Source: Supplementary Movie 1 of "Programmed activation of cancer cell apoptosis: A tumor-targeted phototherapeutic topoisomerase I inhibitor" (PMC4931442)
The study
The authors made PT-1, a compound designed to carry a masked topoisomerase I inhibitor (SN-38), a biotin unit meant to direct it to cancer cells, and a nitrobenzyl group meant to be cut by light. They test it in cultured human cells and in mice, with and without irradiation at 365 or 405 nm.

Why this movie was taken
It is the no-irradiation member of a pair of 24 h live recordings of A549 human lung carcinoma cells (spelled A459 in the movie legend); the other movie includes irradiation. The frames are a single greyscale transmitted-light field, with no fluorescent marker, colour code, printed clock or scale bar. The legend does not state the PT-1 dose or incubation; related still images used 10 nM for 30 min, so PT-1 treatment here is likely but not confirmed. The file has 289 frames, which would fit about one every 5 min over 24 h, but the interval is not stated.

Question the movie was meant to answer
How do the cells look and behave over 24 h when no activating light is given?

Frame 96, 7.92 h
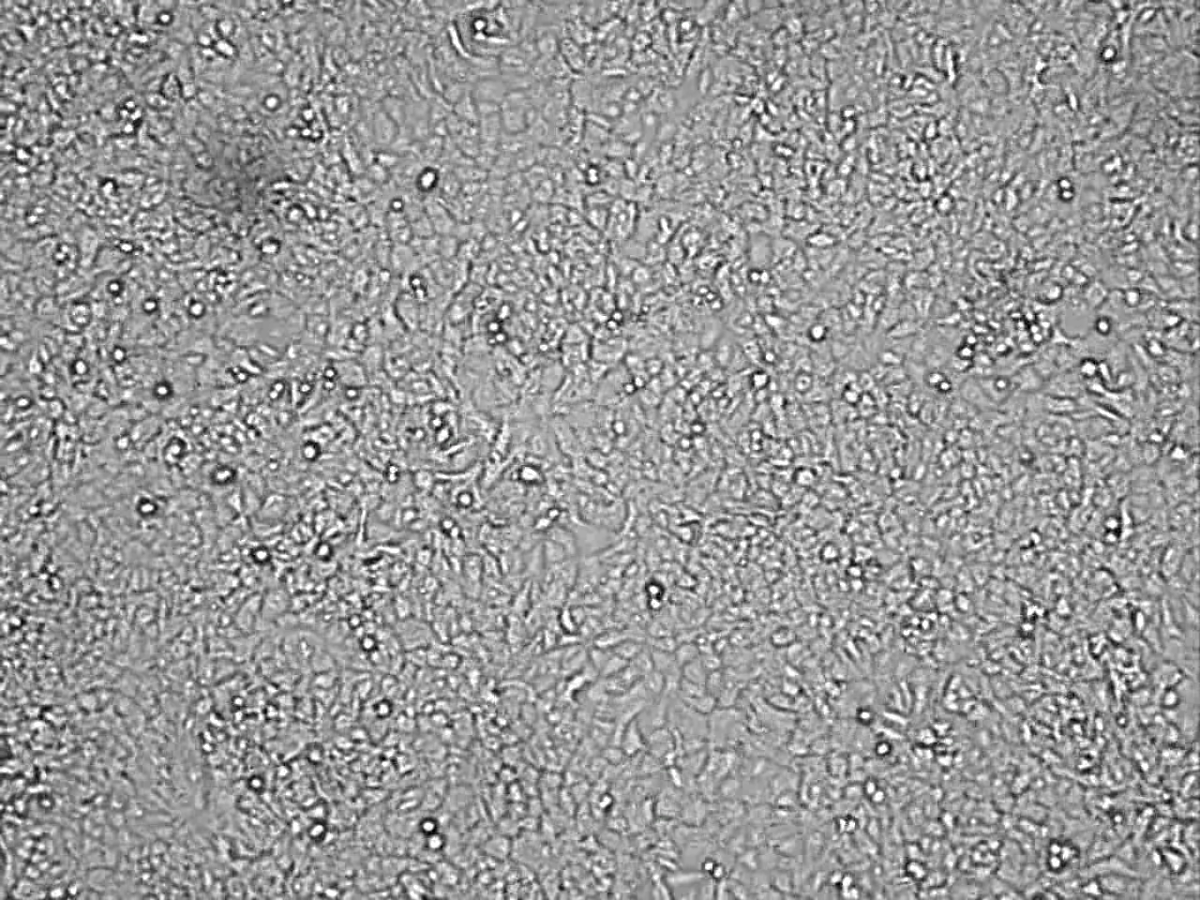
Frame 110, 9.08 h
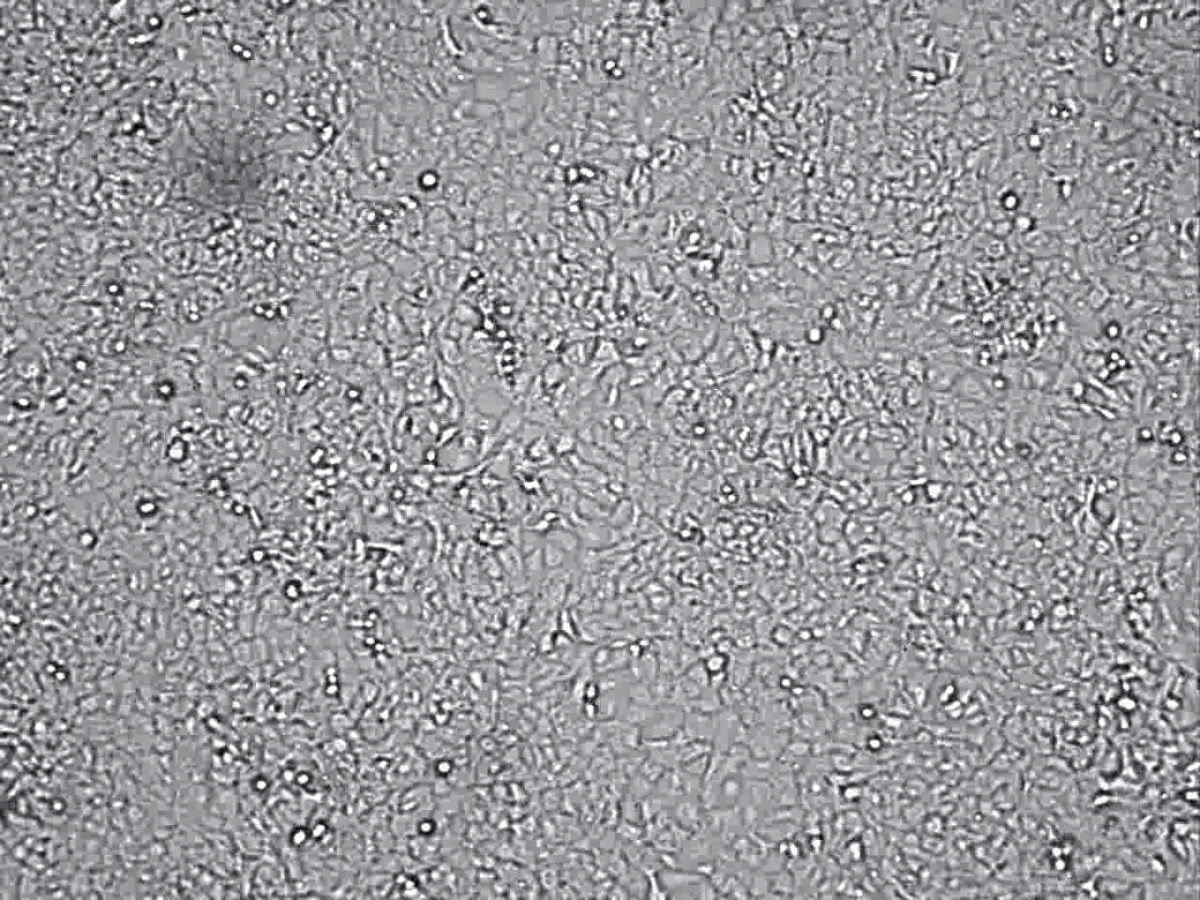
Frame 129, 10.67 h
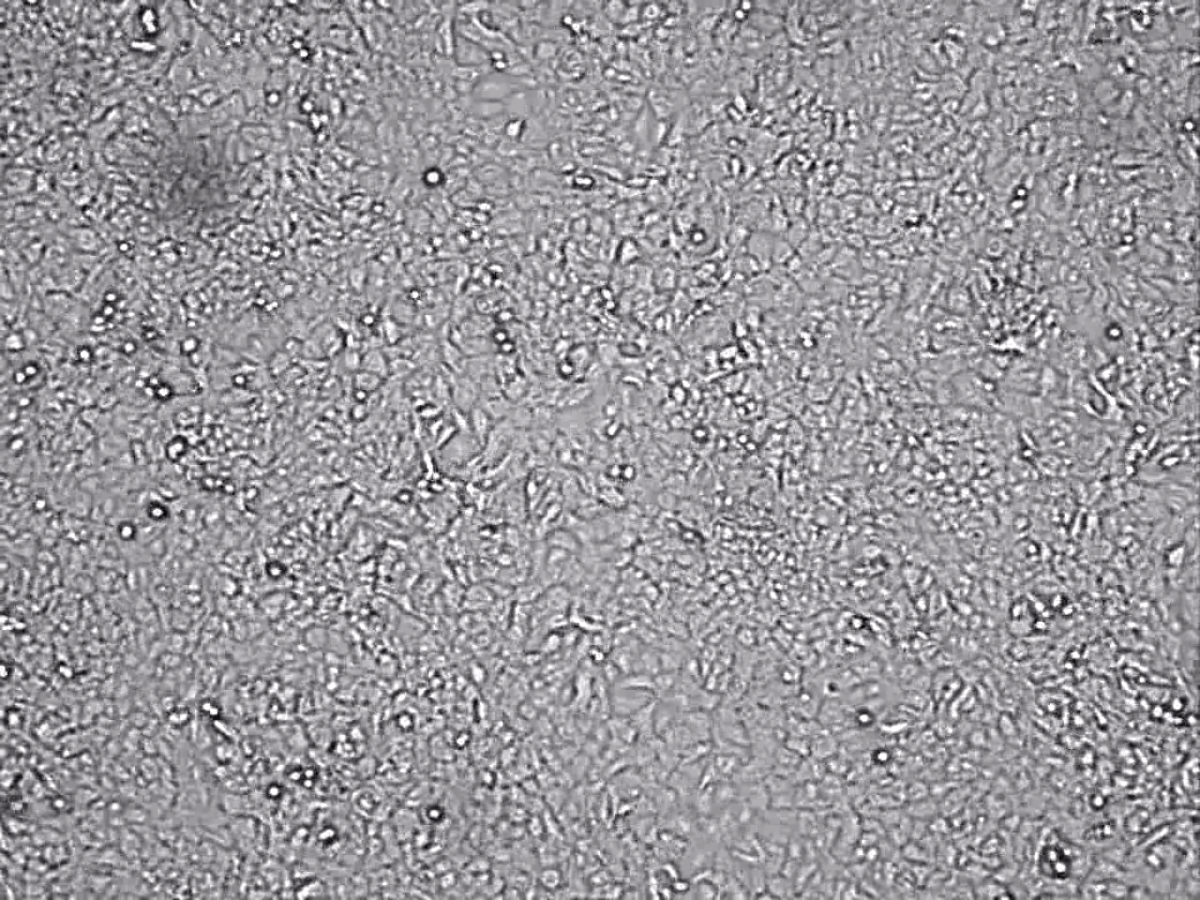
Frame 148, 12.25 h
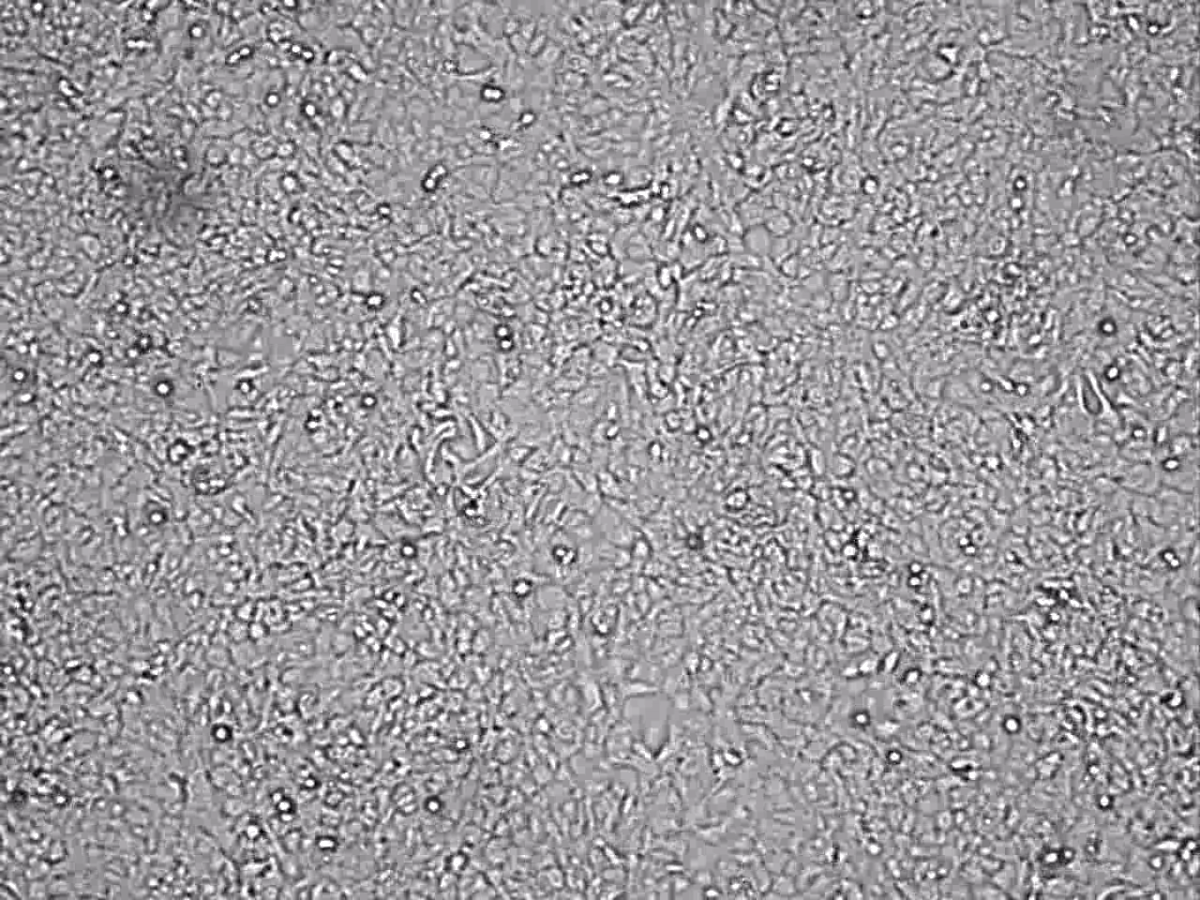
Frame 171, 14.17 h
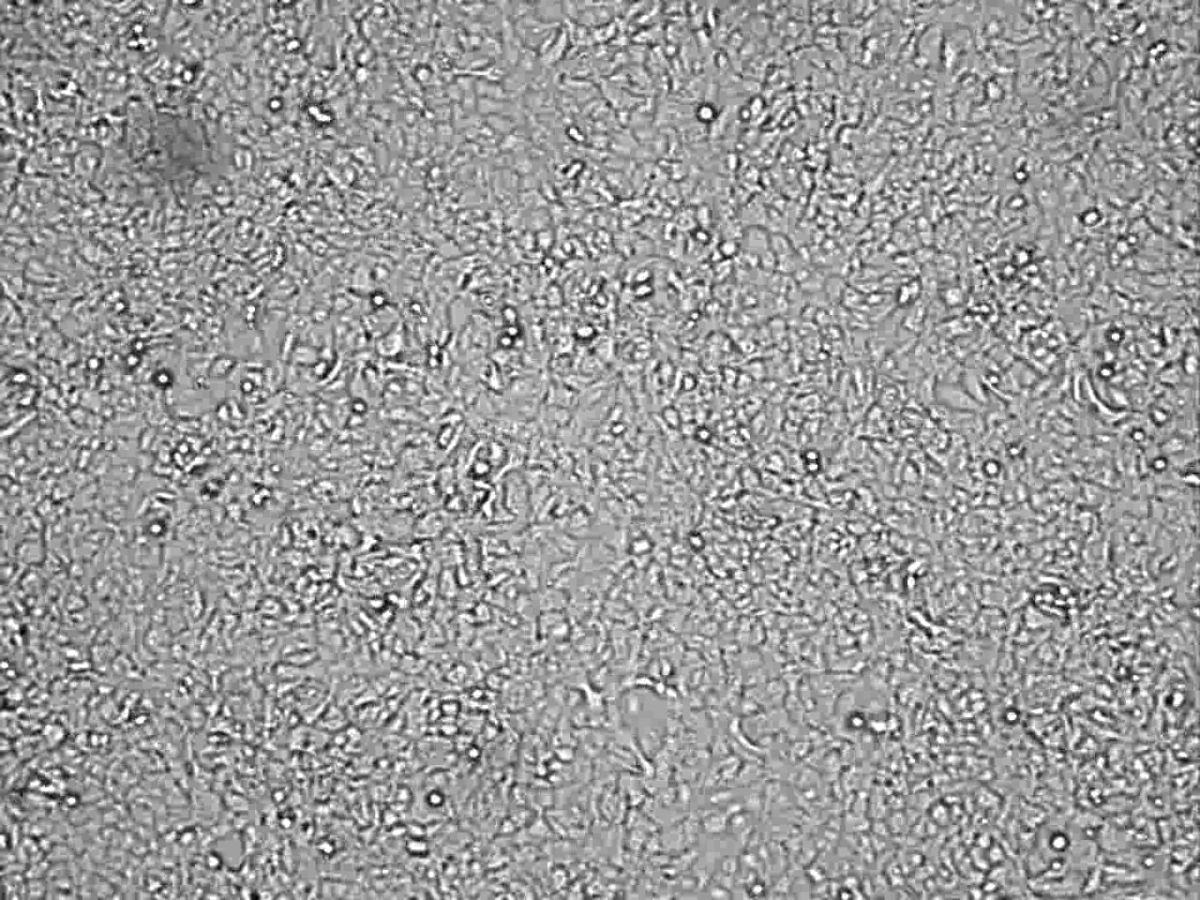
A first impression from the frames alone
A cell stays round for about four hours, becomes two-lobed, then returns to one body and fades. Seen: the cell is one refractile sphere from about 7.4 h through 11.75 h, two-lobed at 12.0-12.33 h, one smaller body at 13.0 h and nearly invisible by 14.17 h. Other cells here round, split and respread within about an hour. Established: unattached or misaligned chromosomes hold cells in mitosis through the spindle checkpoint. Inference: a checkpoint delay ended in a failed furrow and a binucleate cell. Late blebbing death, or one daughter lying over the other, would also fit. It matters because mitotic entry with unrepaired replication damage would be a subtle, non-killing effect of dark PT-1 that a survival readout would miss.

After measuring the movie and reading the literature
A slow-dividing cell whose outcome is unclear
One lung cancer cell stayed round for about four hours, far longer than most neighbours, pinched into two lobes and then looked like one body again, but some ordinary divisions in this crowded culture also look that way, so a failed division is possible and not shown.

Two tests that the strong claim needs could not be run: there is no nuclear or membrane marker, and no untreated movie. Binucleation and a drug effect are therefore untested.

What is seen is one cell. In the no-light recording of A549 cells a flat cell contracts over frames 85-92 and stays a bright sphere until 142, about 4.1-4.4 h if frames are 5 min apart. It is two-lobed at 144-148, then its bright span returns from 34 px to 14 px by frame 155. It dims, and at 175-180 a rounded outline about 30 px wide holds two bright spots. Drift and codec refresh do not explain this. The reader's observation stands, though the fading is respreading.

The long round phase is unusual but not unique. Ordinary division-like events have a tracked round phase of median 5 and 95th percentile 15 frames, within a pool capped below 24. Eight strict tracks reach 48 frames, the target included. By eye 5 of 8 become two-lobed, 2 stay spheres and 1 is irregular; the automatic score accepts 3 of 8. Prolonged mitosis is the likely reading of the target (about 80%), but roundness alone does not prove it.

The failed-furrow reading is undecided. Two of the 8 long-rounded cells go from two lobes to one body: the target and (1008,730), which later looks two-lobed again. Among 93 ordinary events, 33 pass the same re-merge score for at least 8 frames, but many are dimming or separating daughters; by eye at least 3 are true look-alikes, and (782,153) clearly reopens as two. So overlap of daughters can mimic regression. Against overlap, the target has the highest re-merge score of the 20 long tracks, coalesces smoothly, and no second daughter was found. I put overlap at 45% and regression at 40%.

The paper reports no mitotic timing or nuclear number. Its movies, Fig. 2, Fig. 3 and Fig. S24 concern survival and apoptosis. Dark PT-1 does change some transcripts in Fig. 3e, so it is not proven inert, but the legend does not state treatment for this well.

The nearest opened paper, PMC8257792, already shows long mitosis and abnormal exit in untreated cancer cells; PMC3006339 shows slippage in drugged A549 and PMC4910772 delayed cytokinesis ending in binucleation. What remains is one more, unproven, case. H2B and membrane reporters with an untreated dark well would settle it.

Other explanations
1. Furrow regression to one, perhaps binucleate, cell (about 40%). For: span 34 to 14 px in 8 frames, single wide outline with two spots. Against: at least 3 of 93 ordinary events, judged by eye among the 12 highest-scoring, also became one compact body, and 1 of those reopened. The spots may be nucleoli, granules or two daughters.
2. Overlapping or unequally flattening daughters (about 45%). For: those cases, and (1008,730). Against: clear look-alikes are few; most of the 33 of 93 that pass the score for at least 8 frames include dimming or separating daughters, so 35% is only an upper bound.
3. Mitotic slippage with blebbing (about 8%). For: third blob at 147-148, long round phase. Against: abrupt, near-equal lobes like neighbouring divisions.
4. Death or other (about 7%). For: core shrinks from 77 to 56 px; 2 of 8 long-rounded cells stay as inert-looking spheres. Against: no lasting fragments; it respreads.
5. Codec or tracking artefact as the source of the event: under 2%.
6. Dark PT-1 as cause (about 3%, separate question). For: Fig. 3e shows some dark-PT-1 RT-PCR changes. Against: 1 cell, treatment of this well not stated, no untreated movie, Fig. S24 dark PT-1 well is an intact PI-negative sheet, though that cannot show mitotic timing.

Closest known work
Nearest: PMC8257792 (opened). Untreated oesophageal lines filmed every 5 min; mitosis averages 58, 103 and 212 min; 11% (FLO) and 28.6% (n = 7) slip, some after up to 3 h; rare failed cytokinesis. Same: spontaneous long mitosis with abnormal exit. Differs: other tumour, DNA dye proves outcome.
PMC3006339 (opened): phase-contrast A549 under a kinesin-5 inhibitor; mean arrest 18.6 h with zVAD; under 10% die during arrest on drug alone. Same line; differs in drug, far longer arrest, slippage.
PMC4910772 (opened): cytokinesis slowed to nearly 3 h around long carbon fibres, giving binucleate cells. Similar ending; different cause, cell and markers.
PMC11377750 (opened): camptothecin (15 nM, 24 h) and mitotic defects in TDP1-mutant mouse fibroblasts; route plausibility only.
PMC12217976 (abstract only): bridges make cells abandon cytokinesis.
Left as new: only one A549 cell with this sequence in this movie, outcome unproven.

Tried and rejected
1. The target as unique in its long round phase: rejected; 7 other strict tracks reach 48 frames.
2. 'Other long-rounded cells mostly divide' (my earlier wording): withdrawn. By eye 4 of the 7 others become two-lobed; by the automatic score 2 of 7.
3. 'Re-merging is common after ordinary divisions' (my earlier wording): narrowed to at least 3 of 93 by eye (only the top 12 inspected there), upper bound 33 of 93.
4. Loss of the second lobe as proof of regression: rejected by (782,153) and (1008,730).
5. First re-merge metric (single bright lobe required): 10 of 63 for at least 3 frames, 1 of 63 for at least 6, which on its face favoured the target being unusual; dropped because the target also fails it, nearby granules being counted as lobes.
6. Automatic scoring of long tracks missed (270,563) and (816,336), whose spans fused with neighbours (about 50 px), so its counts are low.
7. Following the cell after frame 190: failed, low contrast.
8. First run of the span script crashed; rerun as a check.

